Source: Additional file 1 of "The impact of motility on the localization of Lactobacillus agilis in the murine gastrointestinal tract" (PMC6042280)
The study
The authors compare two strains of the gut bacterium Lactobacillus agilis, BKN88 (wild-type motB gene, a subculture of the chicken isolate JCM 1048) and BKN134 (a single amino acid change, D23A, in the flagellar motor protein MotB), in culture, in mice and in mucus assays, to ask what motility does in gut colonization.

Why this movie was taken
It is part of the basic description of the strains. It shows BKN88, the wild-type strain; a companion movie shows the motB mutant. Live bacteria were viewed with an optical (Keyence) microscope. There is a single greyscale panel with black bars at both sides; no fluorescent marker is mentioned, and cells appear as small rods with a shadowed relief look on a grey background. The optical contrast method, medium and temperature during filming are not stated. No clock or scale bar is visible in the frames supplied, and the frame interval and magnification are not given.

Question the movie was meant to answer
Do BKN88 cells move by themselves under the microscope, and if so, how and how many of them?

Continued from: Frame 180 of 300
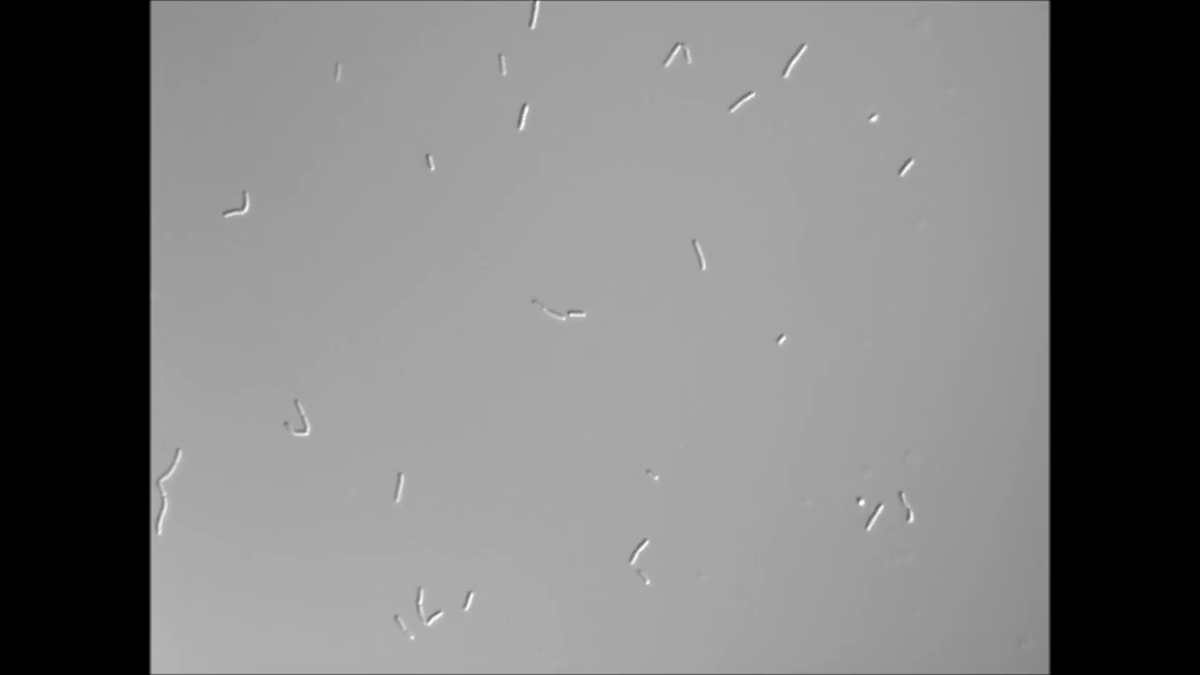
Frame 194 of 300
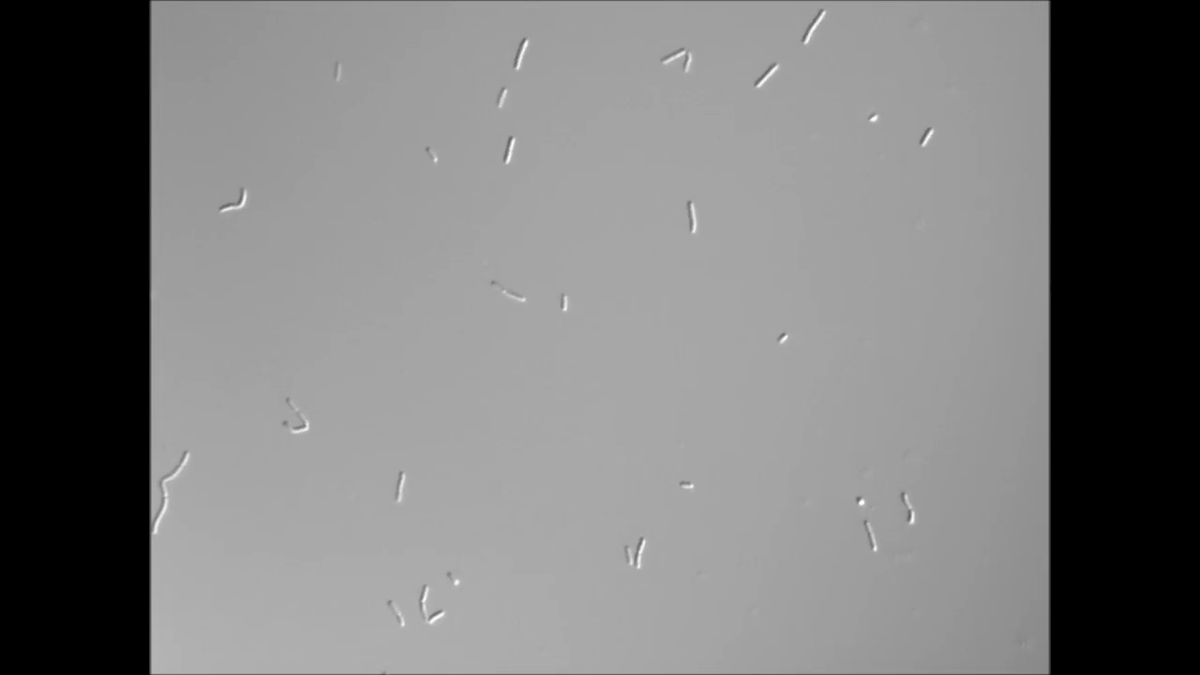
BKN88 cells of very different length now swim at nearly the same speed, which supports thrust rising roughly with drag. The long upper-right rod, two shorter rods near it, the central rod and the very short rod below centre cover almost equal distances, from about one body length for the longest to three for the shortest. Three rods descend in file while others climb, so flow cannot explain it.

The two-cell chain pulls clear of its short companion, which turns steadily through about 90° and advances less than one of its own lengths. They did not stick, and the turn continues after the gap opens, so lasting contact is not what drives it. The single rod beyond the fixed dot-like cell turns more suddenly, by about 50°, after slow progress. A tumble, a snag or flow near its neighbours could each do this.

Near the bottom, a short rod slides up beside a longer stationary one. The top hinged pair opens its angle with little travel.

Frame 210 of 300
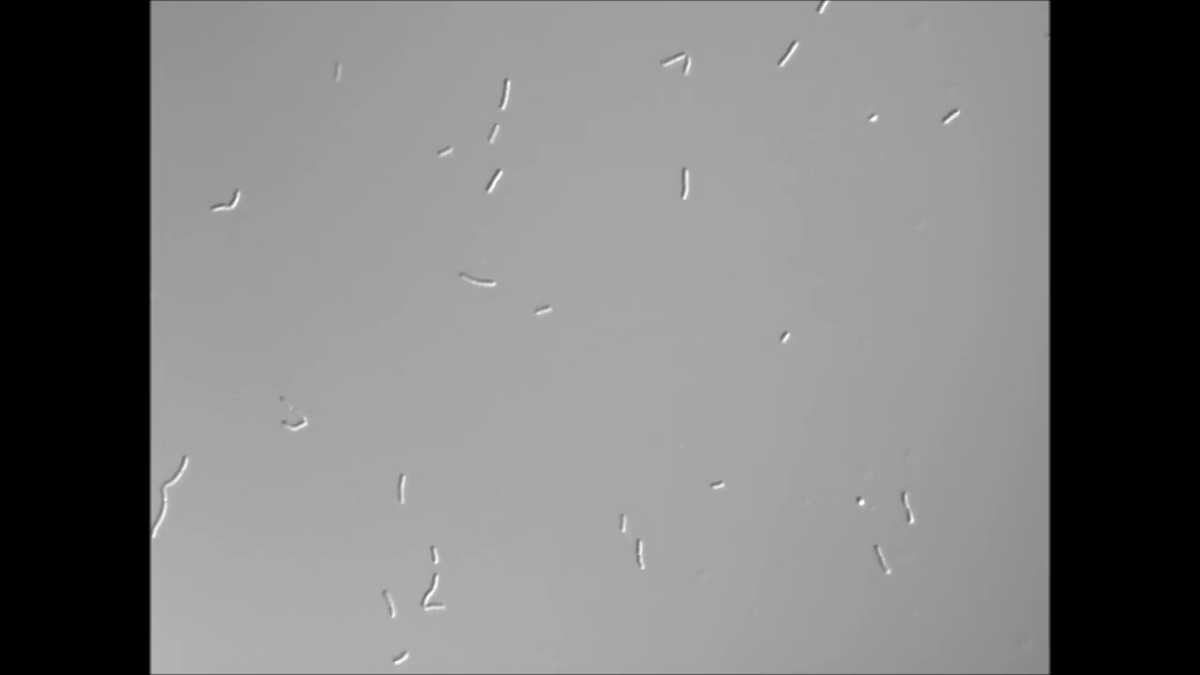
BKN88 swimmers hold their runs without visible reversal, and about half of the 28 or so cells and chains travel, mostly one to two body lengths. In the descending file, the longest rod, at the rear, covers the most ground and narrows its gap to the short one ahead. The extra drag of a long body is therefore being matched by thrust, probably from more flagella.

The short companion of the two-cell chain lingers briefly at right angles to its former axis, then swings back the same way within about six frames, slightly overshoots, and moves off. It makes most of its progress once the swing is over, on a course some 40° away from the chain's. The body thus swung out and returned instead of turning on round, so its leading end stays the same. A brief loss of coordination among its flagella or a small tumble would look like this; flow or a snag remains possible.

Near the bottom, the rod that slid beside a stationary one pulls clear without dragging it along. Another short rod turns through more than 90° and passes the branched chain, which changes its fold and shifts the same way. Contact, local flow or the chain's own motors could move it.

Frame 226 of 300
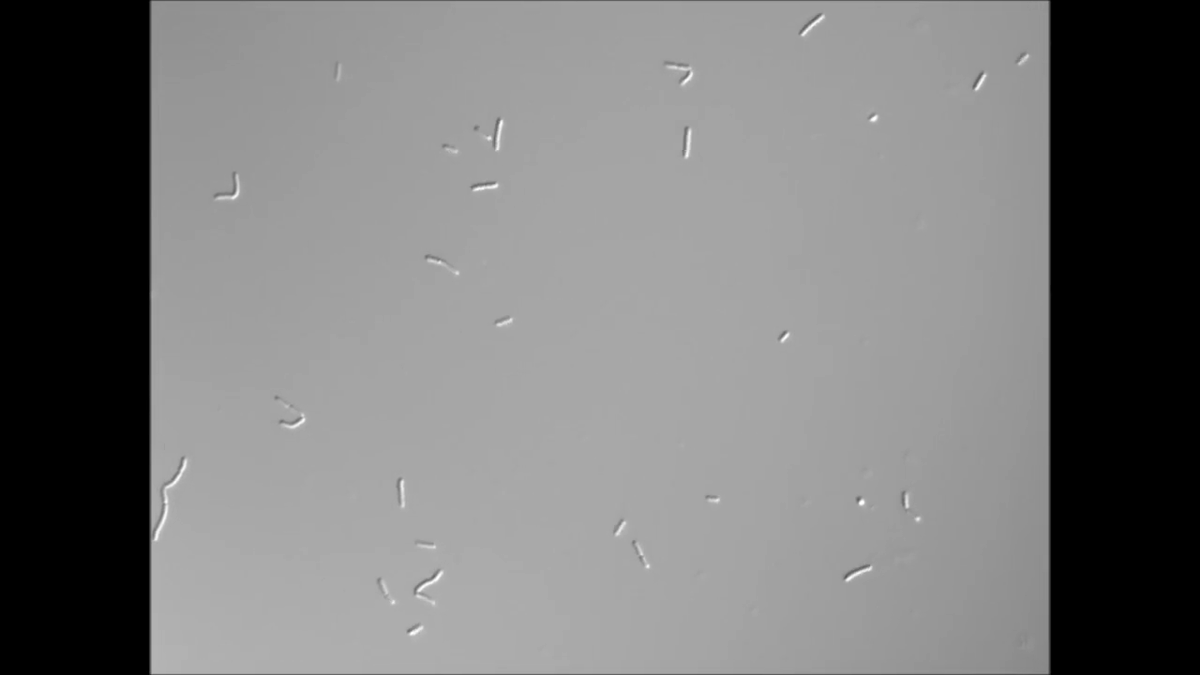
The descending file of BKN88 cells breaks up: the long rear rod keeps advancing about one length, while both shorter rods ahead make little headway and turn. The long rod had been swimming some 10–20% faster than either while all three still ran, so it would have closed the gap even without the stalls. The middle rod begins to swing just before the long rod reaches it, then pivots against or just under the long rod's leading end, through about 100° in all. Flow ahead of the swimmer, contact or a tumble could each start this. The leading rod turns about 50° without being touched, so contact is not essential.

The very short rod below centre also stops after a long run and swings upright and beyond, with no neighbour near it. Stall and turn therefore go together in a cell that nothing could have bumped.

Elsewhere, the central rod, the long upper-right rod, the two-cell chain and a short rod behind it cover nearly equal distances on diverging courses, which still supports thrust matching drag. The rod beyond the dot-like cell swings about 90° while advancing less than a length, so turning again coincides with lost headway. The folded chain at the top keeps turning clockwise.

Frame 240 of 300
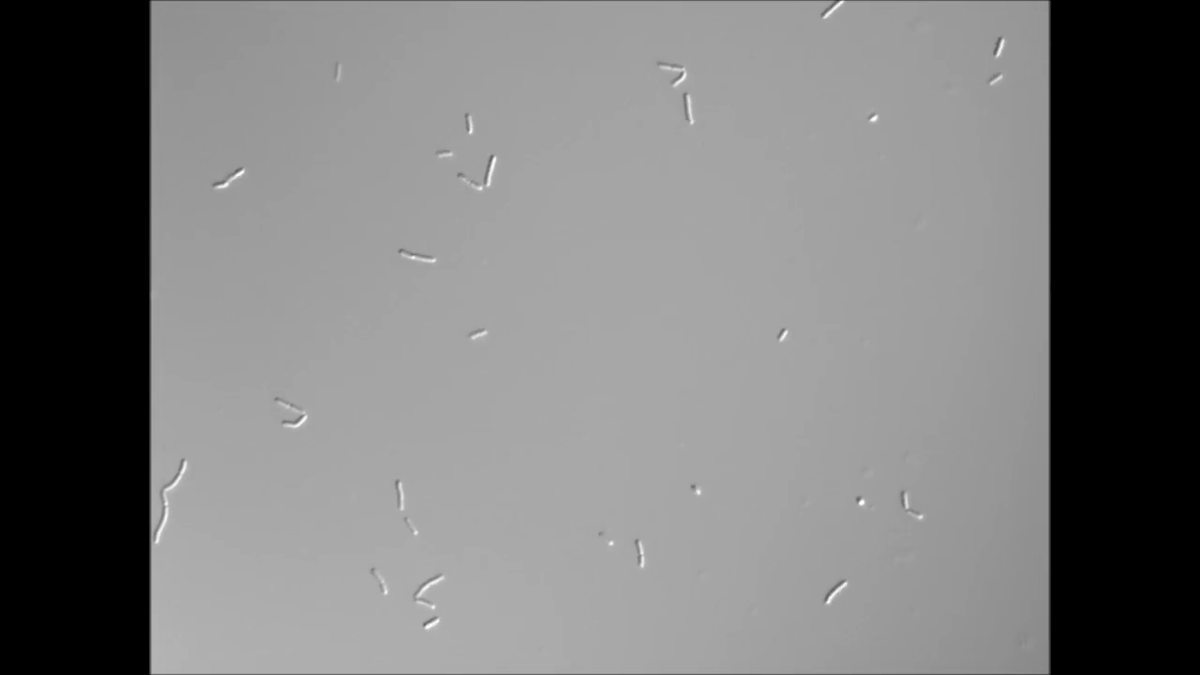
The long BKN88 rod in the descending file swims past its stalled neighbour without being held, advancing about one body length. The middle rod is left behind and, once clear, turns by another 80° or so with little travel, so contact cannot be all that turns it; weak attachment, poorly coordinated flagella or a slow tumble remain possible. The long rod's tip then reaches one end of the leading rod. That rod had begun to tilt before they met, so a push from the tip may add to its turn but did not start it.

The very short rod below centre starts back roughly the way it came, covering about one length. Its axis could be followed through the turn, so the body probably swung round and the same end leads; this is its second change of course, again after a stall.

Elsewhere, two rods near the right edge pass closely in opposite directions without sticking. They, the central rod, the two-cell chain and the short rod behind it cover broadly similar distances despite about a twofold length range, again consistent with thrust matching drag.

Near the bottom, a short rod swings far past its final angle and partly back while advancing about a length. The left hinged pair unfolds from a right angle to nearly straight with little travel, again showing a flexible joint.

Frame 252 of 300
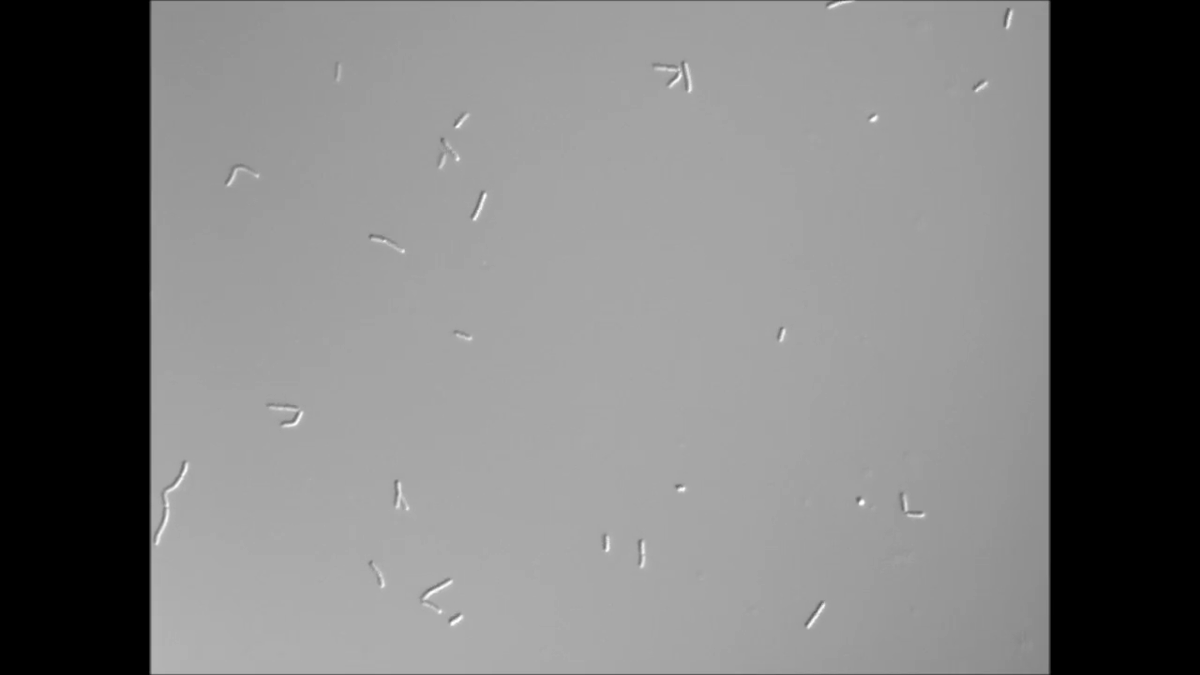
A BKN88 rod turns its whole body round and swims off from its stalled position. The former leader of the descending file leaves the long rod's tip and travels steadily up and leftward by about one and a half body lengths, while the long rod continues downward by about one. Its axis can be followed without a break: the end that led the descent swung up through the horizontal and now leads the new run, some 120° from the old course. So the body rotated and the same pole still goes first; the cell did not back away with its other pole leading. Because it keeps going after separating, a push alone cannot explain the run. Flagella that briefly lose and then regain their common pull could turn a cell this way.

As it reaches a nearly stationary short rod, that rod swings through roughly 100°, suggesting contact or local flow turns it.

Near the top, a rod slides alongside the hinged pair, which shifts only slightly. The left hinged pair folds again.

The two-cell chain covers about twice the distance of the short rod behind it, and several other short rods lag, although some keep pace. The laggards are swinging or close to stalling, so interrupted running, more than weaker thrust, probably holds them back.

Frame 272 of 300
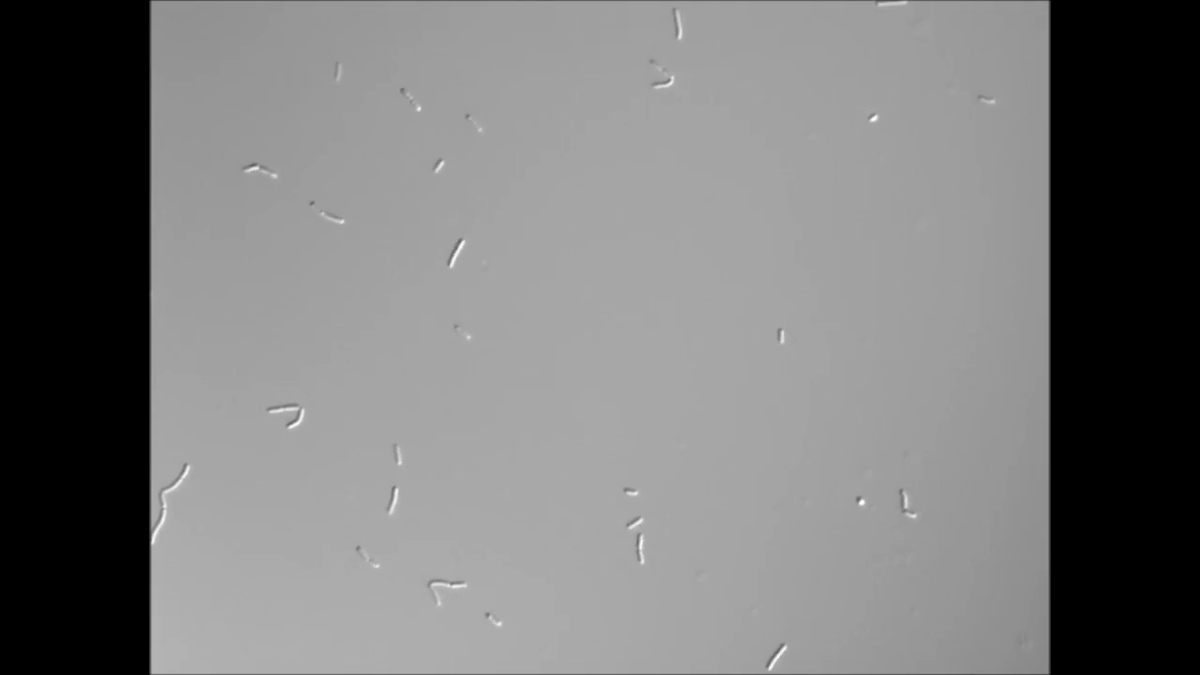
The former leader of the descending file holds its new course: this BKN88 rod runs another two body lengths or so, nearly along its axis. Its turnaround was therefore a lasting change of heading, not a recoil, while the long rod keeps descending.

The short rod it passed shrinks almost to a dot, then lengthens again in the same place. It probably tipped toward the viewing axis, perhaps pivoting on one pole, so some turning happens outside the image plane. Its upper neighbour swings slowly, then abruptly to about 90° from its starting axis, with little travel. The former leader had already moved on, so contact is unlikely; a tumble or weak tether fits better. The short rod that followed the two-cell chain also stalls and swings by about 50°, with nothing close to it.

At lower left, what looked like a Y-shaped form resolves into a short rod swimming clear of a longer stationary one: overlap, not branching. Similarly, the rod beside the top hinged pair departs freely. A very short rod below centre covers about three of its own lengths, so its return run is sustained, while the left hinged chain unfolds and shifts only slightly.

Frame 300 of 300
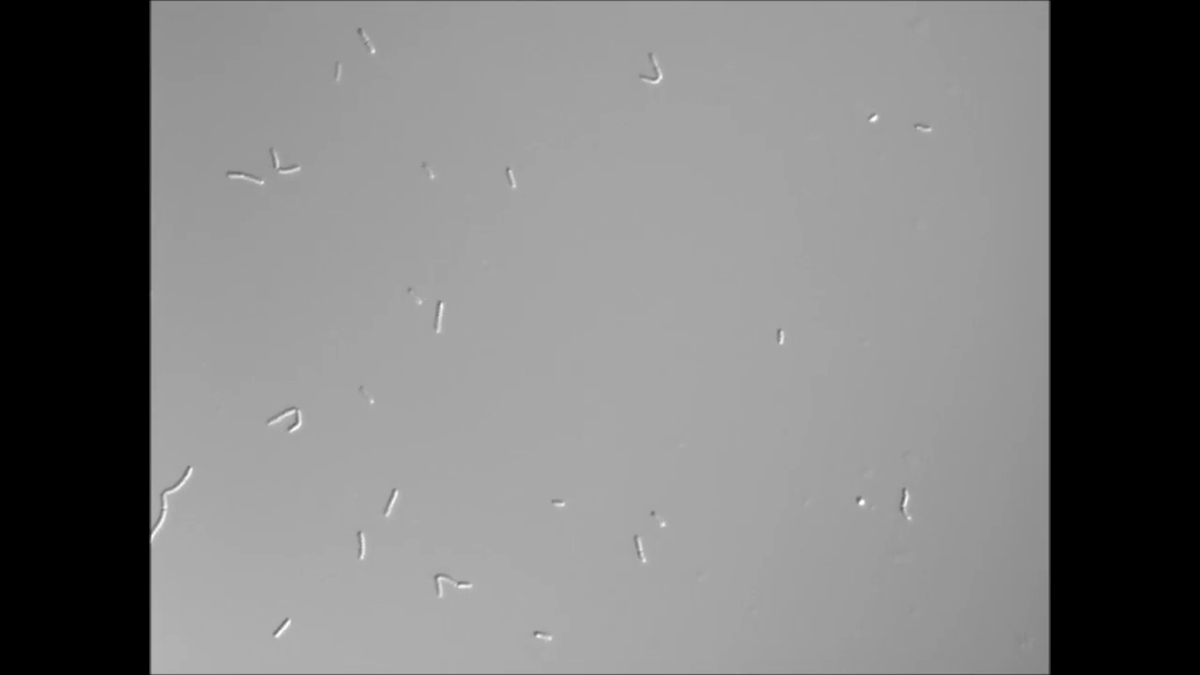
BKN88 cells can resume swimming after a stalled turn: the short rod that swung abruptly near the top now runs about three body lengths along its new axis, and the short rod that had stalled behind the two-cell chain also sets off again, on a course about 60° from its old one. Their motors therefore still work, and a tumble or a brief tether that let go both fit. The small rod below the first again turns more than 90° with little travel.

The second of these restarted rods meets a long descending rod; they overlap and part, keeping their courses, although the long rod tilts somewhat. The two-cell chain passes the left hinged pair, which folds quickly to about a right angle and shifts the opposite way, perhaps through contact or local flow.

The folded chain at the top has now made about one full clockwise turn since the start, circling within about one body length, while the one at left-centre has turned some 210° the other way. Turning that keeps its sense for so long is hard to get from thermal motion, so motors on bent bodies probably drive it.

Most swimmers, from very short rod to chain, cover broadly similar distances. By the end, about ten of 25 cells and chains in view are clearly swimming, in different directions. Wild-type BKN88 thus swims actively, though many cells stay put; the movie alone cannot show that this depends on MotB.

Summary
BKN88 rods swim, presumably by flagella turned by ion-driven motors whose stators contain MotA and MotB; neither filaments nor motors are visible here, though electron microscopy of this strain shows flagella all round the cell (PMC4802830). By frame 17 about ten of two dozen cells or chains travel on separate courses, and by frame 55 some have covered two to five body lengths. Roughly a third to a half swim at any moment, entering and leaving the field, while fixed cells and a dot-like cell keep their places throughout.

Most runs stay smooth or gently curved, with short rods rocking about their course (frames 72–148). Some short rods stall, turn widely and run again: one very short rod stops around frame 90, leaves in a nearly opposite direction by 132, stops again by 226 and heads back by 240. The leader of a descending file turns its body through about 120° and runs off by 252; two other stalled rods restart by 300. Swimmers pass neighbours and chains without sticking (frames 166, 240, 300). Joined chains differ: a slender two-cell chain swims steadily, two folded chains turn almost in place, each in one sense, and the left hinged pair folds and unfolds.

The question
Yes, BKN88 cells move by themselves. Sustained runs (frames 17–55), neighbours separating in opposite directions (72, 118) and mixed headings beside fixed cells (180, 300) rule out drift or Brownian motion as the main cause, although weak drift may contribute. In the companion movie of the *motB* mutant BKN134, about fifty cells followed for most of the film rock and flex but none moves more than about one body length, so the runs very probably need a working MotB. BKN88 swims mostly in steady runs, with occasional stalls, turns and a few large changes of direction (90–132, 210–240, 226–252). About ten to fourteen of 24–28 cells or chains swim at a time. In earlier work almost all BKN88 cells moved in exponential phase and fewer later (PMC4802830), so culture age could explain some idle cells. The movie answers clearly whether they move, but only partly how and how many: flagella are unseen, speed cannot be calibrated, and stuck, tethered and non-flagellated cells look alike.

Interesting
1. Short rods lose headway while turning, then may run again, often on a new course (90–132, 194–240, 252–300). In the file leader the same pole leads before and after, so the body turned and did not back up. Several turns begin with no neighbour touching, so contact is not required; tumbling or brief tethering remain. *E. coli* can also reverse after jamming without motor switching (PMC7326100). Fast imaging of labelled flagella, away from glass, and chemotaxis mutants such as *cheA* or *cheY* could separate these.

2. Two folded chains keep turning in opposite senses, one through about a full turn and the other through some 210°. Constant sense over the whole movie favours motors pushing on a bent body; V-shaped chains of BKN134 show no such turning, though they may be stuck to the glass and the frame intervals may differ. The left pair instead reverses its bend repeatedly (166, 240–300), and some mutant joints also bend slowly, so the flexible link itself needs no motor. A proton uncoupler, if the motor is proton-driven, would test both.

3. Swimming speed hardly depends on length: during steady runs, cells and chains over a threefold length range keep within about 10–15% of one speed (standard deviation), with no trend. Short rods that lag (252) are mostly turning or stalling. Longer cells probably carry more flagella, offsetting drag; I am fairly sure of the equal speeds, less so of the cause. Calibrated tracking combined with flagellar counts per cell would test it.

